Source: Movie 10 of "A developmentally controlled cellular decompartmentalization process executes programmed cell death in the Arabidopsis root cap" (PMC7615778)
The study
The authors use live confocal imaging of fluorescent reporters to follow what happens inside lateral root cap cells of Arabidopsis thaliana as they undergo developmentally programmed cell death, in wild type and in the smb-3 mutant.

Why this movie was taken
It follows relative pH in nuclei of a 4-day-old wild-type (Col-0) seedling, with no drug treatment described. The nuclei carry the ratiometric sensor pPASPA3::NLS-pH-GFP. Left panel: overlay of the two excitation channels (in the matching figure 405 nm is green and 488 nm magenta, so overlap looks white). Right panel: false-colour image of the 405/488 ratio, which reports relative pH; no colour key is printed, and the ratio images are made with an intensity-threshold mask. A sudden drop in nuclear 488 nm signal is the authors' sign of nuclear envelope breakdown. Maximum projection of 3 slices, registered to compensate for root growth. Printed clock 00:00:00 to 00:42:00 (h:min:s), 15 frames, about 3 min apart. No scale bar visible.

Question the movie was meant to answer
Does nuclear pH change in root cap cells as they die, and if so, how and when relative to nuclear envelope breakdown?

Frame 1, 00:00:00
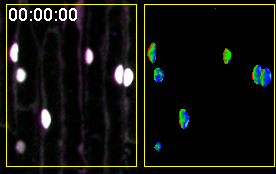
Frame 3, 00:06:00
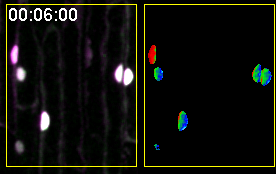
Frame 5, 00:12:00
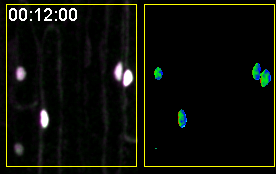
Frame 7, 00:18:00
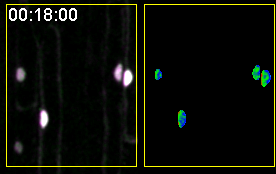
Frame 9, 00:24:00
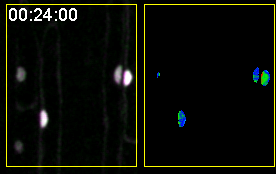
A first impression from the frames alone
In all three observed deaths, nuclear pH control appears to fail while the nucleus is still compact, before its contents are released. Frames: the 405/488 ratio falls in a compact nucleus at 3 min (central), 6 min (upper left) and 33 to 36 min (outer right). The 488 nm signal collapses one or two frames later, at 6, 9 and 39 min. Established: nuclear pores pass protons, so the nucleus should follow cytosolic pH. Inference: acidification reaches the cytosol and nucleus before gross envelope rupture, so rupture is not its cause. The repeat in separate cells at separate times argues against bleaching. A small envelope leak below detection remains possible.

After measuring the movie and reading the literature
Dying root-cap nuclei acidify before they leak
In 3 of 3 root-cap cells seen dying in this movie, the nucleus turned more acidic one 3-minute frame before it visibly spilled its contents, which the source paper already reports and counts.

Root-cap cells of Arabidopsis die on schedule, and this movie follows the pH of their nuclei. What cannot be tested comes first: there is no pH-independent nuclear marker, no calibration, and only one frame every 3 min. Cause and very small leaks are therefore out of reach.

Within that limit the observation holds in 3 of 3 deaths. The 405/488 ratio falls from 0.80 to 0.49 in the central nucleus at 3 min, from 0.85 to 0.58 in the upper-left one at 6 min, and to 0.72 in the outer right one at 36 min. Most 488 signal is gone one frame later in each. Re-centred on each nucleus, the axial spread stays flat in the acid frame (4.52 to 4.44, 5.61 to 5.43, 4.57 to 4.84 px) and rises at release (6.81, 5.90, 5.72), while the surviving neighbour moved as much in the last acid frame. The upper-left step to 5.90 is small; its clear spread is at 12 min. A fixed-centre version had suggested early spread in the outer nucleus, mostly a 2 px shift. The claimed 33 min onset is weak, since survivors dip as far without dying.

The interpretation is partly supported. Gross rupture comes after the ratio drop. But 488 signal already falls by 24%, 9% and 17% in the acid frames, so a minor leak remains possible at 15 to 20%. Acidification outside the nucleus is clear in 1 of 3 cells: near the upper-left nucleus 405 halves with 488 nearly unchanged, and other cells' strips stay flat. It is weak and background-dependent in the central cell, and the outer cell is too dim and shows no drop. 'Failure of pH control' is untested.

In the smb-3 movie one compact nucleus acidifies slowly, but survivors drift too, so it does not repeat the sharp event.

The result is already in the source paper. Its legend states it. Figure 4 shows images, a trace and a count: 14 of 18 cells drop 3 min before breakdown, four at breakdown. Those four speak against extending '3 of 3' to all deaths. Figure 4B appears to be this movie's right-hand pair, rotated. Figure 5 is the smb-3 comparison. The Discussion admits that cause and consequence are not separated. A review and a commentary already describe early cytosolic acidification. The supplementary graphs could not be opened, only their legends.

The finding is real and already published. Only a one-cell extranuclear detail is left over.

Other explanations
1) Small envelope leak with or before acidification: 15 to 20%. For: the 488 losses in the acid frame. Against: no axial spread in 3 of 3 acid frames. Strip 488 is not a usable leak test, because it also does not rise at visible release in the upper-left cell (17.2 to 15.9). 2) Bleaching or mask thresholding: under 3%; survivors fade without the drop. 3) Clipping or channel displacement: under 3% for the main drops, but enough to doubt the 33 min onset. 4) pH-independent change of the sensor: about 5%; untested.

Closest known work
PMC7615778 (source, opened): same movie and result, 18 cells. PMC11530775 (review, opened): cytosolic acidification in lateral root cap death precedes vacuolar collapse and breakdown of compartments, citing Fendrych 2014 and the source. PMC10980337 (commentary, opened): model starting with cytosolic acidification, then decompartmentalization. Fendrych 2014 was not opened; known only through these. PMC9796540 (pollen self-incompatibility, not opened). Left as new: only a same-frame extranuclear 405 drop in 1 of 3 cells, a small addition.

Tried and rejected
The magenta strand left of the central nucleus as its early leak: its ratio is already 0.40 at 0 min while the nucleus is 0.80, and it fades on its own, so a neighbouring dead cell is likelier (inference). Strip 488 as leak detector: fails its positive control. Fixed-centre halo measure: confounded by frame jitter, since a surviving nucleus varied from 18 to 74 grey levels; replaced by the re-centred measure. Faint-strip ratios after 24 min: unusable, because the channel backgrounds diverge.

